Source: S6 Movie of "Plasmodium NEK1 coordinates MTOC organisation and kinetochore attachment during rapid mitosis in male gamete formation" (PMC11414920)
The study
The authors tag the NIMA-related kinase NEK1 in this rodent malaria parasite, follow it by live and high-resolution microscopy, and deplete it to test what it does. They focus on male gamete formation, in which an activated male gametocyte replicates its genome from 1N to 8N within minutes, without breakdown of the nuclear envelope, and builds flagellated gametes.

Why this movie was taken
It is one of a set that compares NEK1 with other tagged proteins in the same living cell. The parasites come from a cross of two lines and carry no knockdown. NEK1-GFP is green; kinesin-8B-mCherry, a marker of basal bodies and axonemes in the cytoplasm, is red; DNA is stained with Hoechst (blue). Single merged panel, widefield microscope with 63× objective, gametocyte filmed 1 to 2 min after activation. There are 8 frames; the methods give 5 s intervals for time lapses, but no clock or scale bar is visible in the frames seen.

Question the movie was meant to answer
Where is NEK1 relative to kinesin-8B and the DNA early after activation, and how do the two signals change over time?

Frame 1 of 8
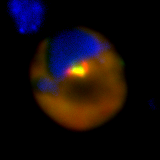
This is a male *Plasmodium berghei* gametocyte that has just been activated, a transition normally triggered in the mosquito gut by cooling and xanthurenic acid. From other work, its microtubule-organising centre (MTOC) has two linked parts across an intact nuclear envelope: an outer cytoplasmic part, which makes eight basal bodies de novo as two groups of four, and an inner nuclear body that sits at the pole of the spindle (PMC8789139). As the genome goes from 1N to 8N over about 8 minutes, the MTOC must split repeatedly, so that each gamete receives one genome and one axoneme. Kinesin-8B reports the cytoplasmic side and Hoechst the nucleus; the movie tests where the kinase NEK1 sits between them and whether the two signals separate or move together.

At this moment NEK1 is concentrated in one focus at the cytoplasm-facing edge of the DNA, as expected for an MTOC that has not visibly divided. The focus is stretched along that edge, over about a seventh of the cell's width, and its centre is saturated, so two halves just starting to part could hide in it. Kinesin-8B overlaps it but reaches nearly twice as far, with NEK1-poor lobes on both flanks, perhaps basal bodies beginning to spread. NEK1 leans slightly toward the DNA, hinting at a more nuclear position, although widefield blur cannot place it inside or outside the envelope. Both proteins also give diffuse signal through the cytoplasm, probably unassembled pools plus some autofluorescence.

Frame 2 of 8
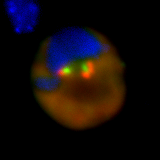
The MTOC has divided. NEK1's single focus is now two, about a fifth of the cell's width apart along the cytoplasm-facing edge of the DNA, each with its own kinesin-8B. The kinase therefore travels with both halves, and nuclear-side and basal-body material appear to part together, within roughly 5 s if the stated interval applies. That speed suggests splitting of a preassembled structure, probably pushed apart by spindle microtubules, though none are labelled here.

The partners now sit side by side: NEK1 faces inward, while kinesin-8B lies outside, as one small spot at one pole and a two-lobed arc at the other. This fits adjacent MTOC compartments. In expansion microscopy each pole of the first spindle carries four basal bodies (PMC8789139), so the unequal shapes more likely come from viewing two similar groups at different angles than from unequal shares. Frame 1's flanking lobes now look more like kinesin-8B already separating, so that MTOC was probably mid-division. The NEK1 haze between the poles, slightly above the cytoplasmic level, could be spindle-associated, but two bright foci this close would also blur into the gap. The DNA remains one mass.

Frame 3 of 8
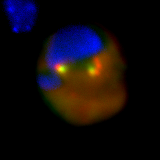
The two MTOC halves are still moving apart, with NEK1 and kinesin-8B travelling together at each. The NEK1 foci are now about a third of a cell width apart, up from a fifth, and the kinesin-8B signals separate by a similar distance. This step is smaller than the initial split, so separation may be slowing, although movement in depth could mimic that. Most kinesin-8B stays outside NEK1 at both poles, so the inner-outer arrangement survives the movement. This suggests a physical link across the nuclear envelope, with an elongating spindle probably pushing from inside.

NEK1 overlaps kinesin-8B more than before, at the pole with the compact kinesin-8B spot and over one end of the arc at the other. This is weak evidence for mixing, because the cell's outline is offset between channels, suggesting motion between exposures. The arc now shows several weak maxima, as a group of basal bodies seen partly from the side would. NEK1 at that pole remains the dimmer of the two foci, perhaps because it lies out of focus. The gap between the poles no longer carries more NEK1 than the cytoplasm does, so the earlier haze was probably mostly blur and gives no sign of spindle enrichment. The main DNA mass has not divided: the poles are separating without visible nuclear division.

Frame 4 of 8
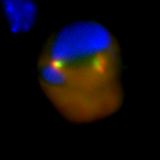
The spindle poles keep moving apart, and NEK1 and kinesin-8B still travel as a pair at each. The NEK1 foci are now a little under half a cell width apart, up from about a third. Kinesin-8B separates by a similar amount and stays outermost, so the offset within each pair barely changes while the poles spread. This strengthens the case for a physical link across the envelope. The step is again smaller than the last, consistent with slowing separation.

At the arc-bearing pole, NEK1 and kinesin-8B now lie as parallel bands with less overlap, so the greater overlap in frame 3 was probably motion between exposures. Between the poles, the Hoechst-poor strip beside the DNA has lost most diffuse kinesin-8B but keeps diffuse NEK1 at nearly the cytoplasmic level. Exclusion of a cytoplasmic protein suggests this is nuclear interior, probably the spindle region: in companion movies of other cells, kinetochore NDC80, EB1 and ARK2 fill just this gap between NEK1 foci. The NEK1 there looks like a diffuse pool, since it is no brighter than elsewhere. The main DNA mass remains undivided; the smaller DNA body beside the compact pole, present from the start, is joined to it by faint Hoechst signal, so it is probably a lobe of the same nucleus.

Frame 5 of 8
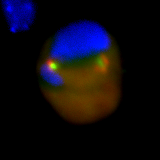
The spindle poles continue to separate, and both are moving: the NEK1 foci now lie a little over half a cell width apart, each having shifted outward by a similar amount. This step is about as large as the previous one, so the early slowing has levelled off and the poles now part at a steady pace. Opposed movement fits a spindle elongating between the poles, although pulling from outside could look the same. The Hoechst-poor, kinesin-8B-poor strip with diffuse NEK1 still connects them, as expected if it is the nuclear spindle region.

Kinesin-8B remains mostly outside NEK1, and at the compact pole it is more distinct from NEK1. At the other pole, it now cups an elongated NEK1 focus, with three lobes around its outer and cytoplasm-facing sides. These are probably individual basal bodies of one group of four, coming into view as the pole tilts or the group loosens; two separate NEK1 foci are not visible there. The main DNA mass remains undivided.

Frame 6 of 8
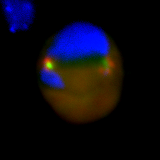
The spindle poles are still being driven apart. The NEK1 foci now lie about two-thirds of a cell width apart, both having moved outward, and the step is close to the last one. The strip with diffuse NEK1 but little kinesin-8B has lengthened with them, as expected of an elongating nuclear spindle, although no microtubules are labelled. The main DNA remains one mass, and its cytoplasm-facing corners now reach closer to the poles, so the nucleus is perhaps being stretched with them.

At the arc-bearing pole, kinesin-8B now resolves into four lobes, two outside NEK1 and two on its cytoplasmic side, one of them slightly inward. Four foci per group is what kinesin-8B marks in other work, the tetrad of basal bodies (PMC6696982), so this is probably one tetrad set around NEK1. The compact pole's kinesin-8B has also become two-lobed, which suggests a similar group there seen more edge-on. NEK1 at the four-lobed pole is a dim, elongated band, still unsplit, while the other stays bright and compact; defocus could explain that difference. A faint Hoechst speck among the lobes is of unclear identity.

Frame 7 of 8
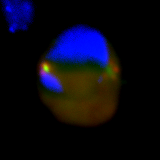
The spindle has now pushed its poles out to the sides of the cell. The NEK1 foci are about three-quarters of a cell width apart, up from two-thirds, a slightly smaller step than the last, and now span about the full width of the main DNA mass. The NEK1-containing, kinesin-8B-poor strip still runs between them.

At the dimmer pole, the DNA's nearest corner has extended toward the cytoplasm along with NEK1, by more than the whole cell drifted. This supports nuclear stretching, perhaps through kinetochore or envelope attachment to the pole, but the DNA remains undivided. At the compact pole only a thin Hoechst bridge, passing outside NEK1, still joins the main mass to the smaller body.

Each pole keeps both proteins, with most kinesin-8B outside NEK1. The four lobes at the dimmer pole persist in the same arrangement, slightly farther apart although fainter, so they are lasting structures and probably the basal bodies of one tetrad. Two lobes remain clear at the compact pole. The Hoechst speck near the four lobes has moved inward as the pole moved out, so it is probably not attached; organellar DNA is one possibility.

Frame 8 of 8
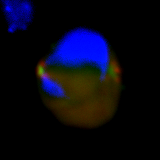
The spindle poles have reached opposite sides of the cell, and the NEK1 foci are now about four-fifths of a cell width apart. Most of this step came from the compact pole, whose NEK1 now lies against the cell edge; the other barely moved outward, perhaps because its kinesin-8B lobes already fill the space between NEK1 and the edge.

At the compact pole, NEK1 has spread along the cell edge: its peak drops by about two-fifths but its summed signal by only about a tenth, so this is mostly a change of shape or tilt. Kinesin-8B there curves round its outer side in three lobes. Four lobes persist at the other pole, so the two poles now look like similar basal-body groups seen at different angles. Neither NEK1 focus has split again.

The main DNA has extended a thin tail just inside the dimmer pole, suggesting chromatin is being pulled or the nucleus deformed. The tail reaches the earlier Hoechst speck, so that speck may be nuclear rather than organellar DNA, unless they merely overlap. At the compact pole the bridge to the smaller DNA body is fainter still, although the DNA on both sides is bright.

Across the movie, NEK1 and kinesin-8B stay adjacent and separate together, with NEK1 mostly on the nuclear side. This supports coupled MTOC halves, without proving which side of the envelope NEK1 occupies.

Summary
In an activated male gametocyte, a two-part MTOC links cytoplasmic basal bodies to nuclear spindle poles, and its division helps distribute axonemes and genomes together. Taking the stated 5 s interval, the movie covers about 35 s. At 0 s, NEK1 forms one elongated, saturated focus beside the DNA, with kinesin-8B overlapping and flanking it. By 5 s there are two NEK1 foci, each paired with kinesin-8B. The pairs then move apart, fastest at first and then at a nearly steady pace, from about a fifth of the cell's width to a third at 10 s, just over half at 20 s and about four-fifths at 35 s. A strip with diffuse NEK1 but little Hoechst or kinesin-8B lengthens between them. It is probably the nuclear spindle region: microtubules are unlabelled here, but in companion movies NDC80, EB1 and ARK2 occupy the gap between NEK1 foci. The main DNA mass never divides, but by 35 s it has a tail beside one pole. Spindle elongation probably drives separation, with coupling across the envelope keeping each pair together.

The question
Partly answered. NEK1 lies next to kinesin-8B at the DNA's cytoplasm-facing edge, and each NEK1 focus keeps a kinesin-8B partner as the MTOC separates. They overlap in frame 1; from frame 2 they are mostly side by side, with NEK1 generally inward and kinesin-8B outward. From frame 6 kinesin-8B forms four lasting lobes around NEK1 at one pole, probably a basal-body tetrad, and two to three lobes at the other. This favours neighbouring MTOC compartments, with NEK1 nearer the nuclear side. Widefield blur and motion between exposures prevent assigning NEK1 to either side of the envelope. Brightness is a poor guide to amount: both signals fade across the whole cell (cytoplasmic kinesin-8B by about half, NEK1 by about a quarter), as bleaching would do. NEK1 at the arc-bearing pole falls by more, about half after the split, from defocus or real loss. The split falls between frames 1 and 2, so its order is unresolved. One unperturbed cell cannot show whether NEK1 is needed.

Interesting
First, the poles begin with different kinesin-8B patterns, compact at one and a longer arc at the other (frames 2 to 4), but both resolve into several lobes by frame 8. Expansion microscopy finds four basal bodies per pole at this stage (PMC8789139), so two equal tetrads seen at different angles is the likelier reading; confidence is moderate. Expansion microscopy of timed cells with NEK1, centrin and SAS4 labels would place NEK1 against each basal body.

Second, the main DNA signal at least doubles from frame 2 to 8, with clipping in later frames, while the neighbouring nucleus does not brighten. A first genome replication can begin within 20 s of activation (PMC5457135). However, Hoechst also climbs from the first frame in the companion movies, including one whose spindle is already bipolar at the start, so dye uptake or a filming effect is likely to contribute; confidence in the brightening is high, in replication as its cause low. Volumetric DNA quantification with and without a replication inhibitor, and with sparse illumination, would help.

Third, the smaller DNA body stays by the compact pole, joined to the main mass by a Hoechst bridge that thins as the pole moves out, while the main mass grows a tail at the other pole. Both may be nuclear lobes shaped by the poles; confidence is moderate, because blur can also bridge neighbouring bodies. Three-dimensional imaging with nuclear-envelope and kinetochore markers, plus spindle inhibition, would test this.

